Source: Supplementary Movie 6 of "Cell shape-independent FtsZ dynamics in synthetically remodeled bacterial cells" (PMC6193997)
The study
The authors grow live Escherichia coli in micron-sized agarose holes of chosen shapes, using A22 (disrupts MreB, so the rod shape is lost) and cephalexin (blocks division by inhibiting FtsI), and examine how FtsZ is organised and behaves at midcell.

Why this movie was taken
It is part of the time-lapse imaging of FtsZ in rectangular cells. Left panel: a large, drug-treated cell shaped in a square hole. Right panel: an untreated cell, included as a size reference. Both cells stand upright, so the view is along the long axis onto the division plane. Both express FtsZ-GFP (shown in grey) from an extra chromosomal site in addition to native FtsZ, at about 30% of total FtsZ; brighter means more FtsZ-GFP. The movie has 40 frames and no printed clock. The methods give 2 s intervals for the kymograph time-lapses, but it is not stated that this applies to this file. Imaging was at room temperature. Scale bars 1 µm.

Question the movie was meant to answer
How does the FtsZ-GFP signal at the division plane behave over time in a large square-shaped cell?

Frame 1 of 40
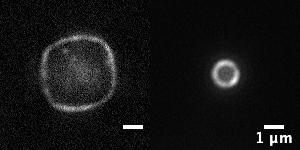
FtsZ, the bacterial tubulin homologue, lines the membrane at the division plane in both of these upright cells, so we are looking straight onto the Z-ring. From other work, FtsZ binds GTP and forms short protofilaments that FtsA and ZipA tether to the inner membrane. These filaments treadmill, adding subunits at one end and losing them at the other, and they guide the septal wall synthases, including FtsI.

In the large cell, A22 has disabled MreB, letting the cell widen and take the mould's shape, while cephalexin blocks FtsI so that septal wall synthesis cannot proceed normally. The test is whether FtsZ still organises and moves along a much longer, flatter-sided perimeter.

At the start, FtsZ-GFP follows the whole rounded-square outline, about 3.5 µm across, against roughly 1 µm for the untreated ring. The band is patchy: denser stretches lie along parts of several sides, with weaker stretches between them and no obvious preference for corners. These patches are probably clusters of overlapping filaments, although the noisy signal exaggerates fine texture. The diffuse interior signal probably combines unassembled cytoplasmic FtsZ with out-of-focus light. The untreated ring is also uneven, with one brighter arc. A single frame cannot show whether any patch is moving.

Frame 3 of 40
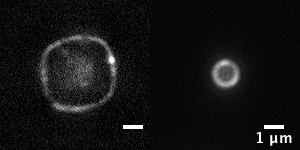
FtsZ in the large cell suddenly becomes concentrated at one point: a compact spot about 0.45 µm long, nearly three times the typical level of the band, sits on a flank in frame 3. It appears exactly where the band was already densest in frames 1-2, and its signal rises by more than half in a single frame, with nothing seen travelling to it along the membrane. If frames are 2 s apart, treadmilling at 20-40 nm/s (PMC7840769) would shift a cluster by less than a tenth of a micron, so it cannot easily explain this. Rapid local assembly on a dense patch would fit the location, and so would a pre-existing FtsZ-GFP cluster at that place entering the focal plane from above or below; a one-frame detector artefact is also possible. Whether the spot persists will help separate these.

The rest of the band stays continuous, with changes in its patches close to the noise. In the untreated ring, the brighter arc weakens, consistent with filament turnover, but two steps cannot establish a direction.

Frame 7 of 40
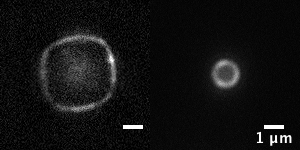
The FtsZ concentration on the flank outlasts its sudden appearance and stays compact. Through frame 7 it remains about half a micron long and roughly two and a half times the typical band level, peaking within about 0.1 µm of the same place while its absolute signal falls only slightly. This persistence argues against a one-frame detector artefact and against a particle briefly passing through focus. A stable FtsZ cluster held at one membrane site fits best, whether it assembled there or came into the focal plane. There is no clear travel of the peak, so the spot itself is not evidence of treadmilling.

Elsewhere, FtsZ thins along the opposite flank by frames 6-7, and the dense stretch on one adjoining side no longer reaches as far toward the corner between them. Local filament loss or exchange could cause this, but slight defocus could too, and no direction is established. The untreated ring remains closed and patchy while its total signal falls steadily by a few per cent per frame, as bleaching would produce.

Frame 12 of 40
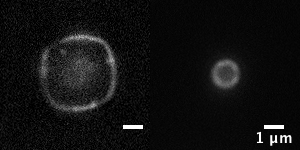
FtsZ is rearranging locally around the large cell, with loss at some places and gain at others, while the flank cluster stays put. Its absolute signal falls, together with that of the whole band, and dips further in frame 12, but it is still the densest point of the band, at about 1.7 times the typical level. If frames are 2 s apart, treadmilling at typical speeds in E. coli (about 28 nm/s, PMC9525312) would have carried it roughly 0.3 µm over this interval, yet it shifts by no more than about 0.1 µm. It therefore behaves as a stationary cluster.

On the opposite flank, FtsZ partly recovers in frames 8-9, and forms a brief compact patch in frame 11, which weakens simple bleaching as the cause of its earlier thinning. FtsZ meanwhile thins at that flank's other corner, leaving a near-gap by frame 12. A faint spot about half a micron inside this corner is clearest in frame 12, but is weakly present in the first frames too, so it is probably a lasting FtsZ structure near or out of the focal plane rather than filaments released from the gap.

The untreated ring keeps its diameter and dims rather evenly, mainly through bleaching, with no visible constriction.

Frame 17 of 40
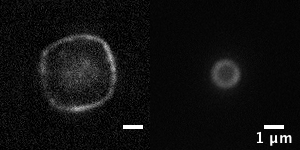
FtsZ refills the near-gap at the corner: a thin band bridges it by frame 15 and persists through frame 17. The break was therefore temporary, filled probably by new or lengthening filaments, or by filaments returning to the focal plane. The neighbouring flank shows a similar cycle, becoming thin and diffuse in frames 13-14, with a break toward its other corner, then partly recovering. Gain and loss at separate sites fit continual filament exchange, but the blurring there means local tilt or defocus could contribute. The faint spot inside the refilled corner is weaker than in frame 12 but still detectable when frames are averaged, so it did not feed the refilling in any visible way.

The cluster on the opposite flank stays at the same place through frame 15, close to twice the typical band level. In frames 16-17 FtsZ accumulates on both sides of it, most clearly between cluster and nearby corner, so that it becomes part of a dense stretch well over a micron long. The cluster's fixed position gives no treadmilling direction. The untreated ring dims further without constricting; its filled-in look in frame 16 is brief defocus.

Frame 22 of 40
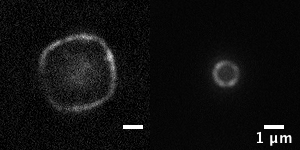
FtsZ is lost from one stretch of the division plane while accumulating on the next. Along the flank that had been thinning, the mid-flank patch fades by frame 19. By frame 22, a stretch over a micron long, reaching toward the corner beside which the band had broken in frames 13-14, is almost bare, at less than half the typical band level. FtsZ meanwhile becomes denser around the flank's other corner, the one that had just refilled, and along the side next to it. This opposite change argues against bleaching or whole-cell defocus, though local tilt remains possible. If frames are 2 s apart, one treadmilling end would retreat only about 0.3 µm, so many short filaments probably shortened or detached together. Nothing shows that the lost FtsZ moved to the neighbouring patch.

On the opposite flank, the long dense stretch gives way to a compact peak by frame 22, thinning toward the nearby corner; its shifting maximum gives no consistent direction.

The untreated ring sharpens from frame 18 as it comes back into focus, while its total signal goes on falling, so bleaching continues beneath the focus change. Its slightly smaller outline reflects refocusing, not demonstrable constriction.

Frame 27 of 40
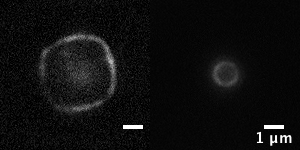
FtsZ returns only weakly and briefly to the nearly bare flank. A diffuse band extends along it in frames 24-25, reaching the far corner where the flank had been bare. By frame 27 the half nearest that corner is almost bare again, while the other half keeps a clear band. Local assembly followed by loss would explain this, although the band's blurred look means tilt or defocus may contribute. FtsZ also thins around the once-refilled corner, where it had been dense in frame 22, leaving the adjoining side's signal concentrated near its middle.

On the opposite flank, the dense FtsZ lengthens along the band, and its peak shifts about 0.2 µm away from the nearby corner. If frames are 2 s apart, the average is 20-30 nm/s, compatible with published treadmilling (PMC7840769), but most of the shift falls between frames 26 and 27, too fast for one treadmilling patch. FtsZ on the inner edge of the band stays where the cluster has been. So a fixed cluster probably overlaps a separate stretch of band that gains FtsZ on one side.

The untreated ring dims through bleaching and keeps one weak arc, without constricting.

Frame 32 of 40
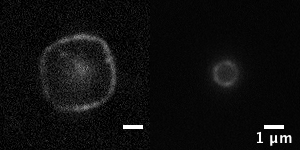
FtsZ keeps redistributing around the large perimeter, and the flank cluster separates from the moving part of the band. In frame 28 both are visible: the dense stretch of band lies about 0.3 µm further from the nearby corner, while the cluster remains at its original place as a compact spot slightly inside the band. The stretch then thins, so that the cluster alone stands out in frames 29-30 before weakening in frames 31-32. A stationary cluster beside a changing band explains this better than one patch moving out and back.

On the adjoining side, the dense patch shifts about 0.45 µm toward the once-refilled corner in frames 27-30. This could be a short directional run, but at 2 s per frame it would be about 75 nm/s, faster than typical treadmilling, so unequal gain and loss at its two ends remains likely. On the opposite flank, the remaining band fades while a faint one returns along the bare half, and after a mid-flank break in frame 31 a thin band spans the whole flank by frame 32.

The interior haze becomes more prominent in frames 28-32, and the faint spot inside the once-refilled corner returns to view at its old place, which suggests a shift in focus at least in part. The untreated ring stays patchy and closed, dimming without clear constriction.

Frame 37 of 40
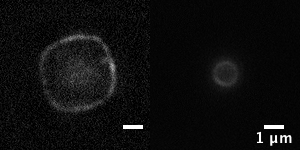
FtsZ on the cluster flank moves away from the cluster while the cluster itself stays behind. The cluster tightens once more in frame 33, then a dense stretch forms on the band beside it, and by frame 37 the band's peak lies about 0.35 µm further from the nearer corner. If frames are 2 s apart, that is about 45 nm/s, near the upper end of treadmilling speeds measured in E. coli (20-40 nm/s, PMC7840769), but the peak wavers on the way, so uneven filament gain and loss remains possible. The band between cluster and corner thins. What remains at the old position is a faint inward spur, clearest in frames 36-37, at the same place along the flank as the cluster; it is probably the residual cluster, slightly inside the band or in a slightly different plane.

On the opposite flank, the thin band that had spanned it becomes patchy and nearly bare in places from frame 34, so reassembly there was again temporary. On one adjoining side, a compact patch is brightest in frame 33 and remains dense through frame 37, its peak shifting by about 0.25 µm and back; on the other, the dense stretch evens out.

The concentrated interior haze spreads by frame 34, favouring mobile or out-of-focus FtsZ over a fixed structure. The untreated ring dims without constricting.

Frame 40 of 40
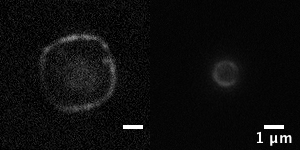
FtsZ at the end of the cluster flank forms a more definite inward-pointing structure at the cluster's old position. The faint spur is a compact patch just inside the band in frame 38, a thin projection in frame 39 and a short hook in frame 40, when the band between it and the nearby corner is nearly broken. Its position along the flank is that of the cluster seen since frame 3, so it is probably the same stationary FtsZ, exposed as the neighbouring band thins and the dense stretch moves off. A bundle partly peeling from the membrane, or the offset end of a tilted band, would also fit. A local membrane fold is less likely, since cephalexin-treated cells showed no invaginations at FtsZ sites (PMC5016829), but cannot be excluded.

On the opposite flank, FtsZ returns along much of its length in frame 39. By frame 40, one half and its corner are almost bare, while the other end keeps a band, so gain and loss remain local.

Across the movie, FtsZ stays on the large perimeter and is continually remodelled, probably by filament turnover. A few patches shift for several frames, in either direction, but no sustained directional treadmilling is resolved; steps of about 0.06 µm per frame would be hard to tell from local gain and loss at this noise. Neither cell visibly constricts.

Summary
FtsZ polymerises on GTP into short filaments that FtsA and ZipA hold against the inner membrane; from other work, these filaments treadmill at about 20-40 nm/s (PMC7840769) and guide septal wall synthesis. Here FtsZ-GFP outlines the division plane of a cell about 3.5 µm wide, in which A22 has removed MreB-dependent shape control and cephalexin blocks FtsI. FtsZ follows the rounded-square membrane from frame 1, so a band can occupy this perimeter of over 11 µm without normal FtsI activity.

Most of the band is remodelled locally. The opposite flank loses FtsZ along more than a micron by frame 22, carries a thin band at frame 32 and is partly bare again at frame 40. One flank behaves differently: a bright cluster appears at frame 3 and keeps its place, at times merged into a dense stretch (frames 16-20) or weakened (frames 31-32), and ends as an inward spur at the same site. Filament turnover probably drives the remodelling, with some contribution from focus and tilt. The large cell's band dims to about half and the untreated ring's total signal to about 30%, largely through bleaching. The untreated ring stays closed at roughly 1 µm. Neither cell visibly constricts. If frames are 2 s apart, the movie spans about 78 s.

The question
The movie answers the question partly. FtsZ-GFP in the large cell forms a patchy band along the flanks and around the corners, without a lasting corner preference, and its density rises and falls locally over a few to tens of frames, for instance on the opposite flank in frames 17-22, 32 and 40. Such changes fit a dynamic assembly, and agree with the 10-30 s turnover reported from photobleaching of other Z-rings (PMC2938336) and with the authors' own photobleaching movie of a rectangular cell, where the bleached half largely refills.

Treadmilling is suggested but not demonstrated. Dense stretches shift along the membrane for a few frames, in either direction: about 0.45 µm on an adjoining side in frames 27-30 and 0.35 µm on the cluster flank in frames 33-37, the latter near published speeds if frames are 2 s apart. The supplement describes this cell as treadmilling. At this noise, however, slow directional movement is hard to separate from independent gain and loss, so the lack of a clear sustained run is not evidence against it. Focus changes and the unconfirmed frame interval limit any speed estimate, and one cell cannot establish generality.

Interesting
First, one FtsZ cluster stays within about 0.2 µm of the same membrane site while the band beside it changes. It may be a stable, perhaps aggregated, FtsZ structure, or a preferred assembly site rich in FtsA or ZipA. The authors point out a bright, immobile FtsZ spot in another square cell, so a non-dynamic subset is plausible. I am fairly sure of the fixed position, not its cause. Two-colour imaging with ZipA, and photobleaching of the spot alone, would test this.

Second, FtsZ leaves the opposite flank while the corner and side next to it gain FtsZ (frame 22), and the flank empties again by frame 40. Patches may compete for a limited FtsZ pool, or the band may tilt. My confidence in competition is low. Volumetric imaging and altered FtsZ levels would separate these.

Third, FtsZ forms an inward hook beside a near-break in the band (frames 36-40), at the cluster's site. It is probably the cluster left exposed as the band moves off, but a peeling bundle or the offset end of a tilted band would also fit. The structure is fairly convincing; its nature is uncertain. A membrane dye with 3D super-resolution would also test for a membrane fold. A second faint FtsZ spot recurs about half a micron inside one corner, possibly on the same out-of-plane structure or another inactive cluster.

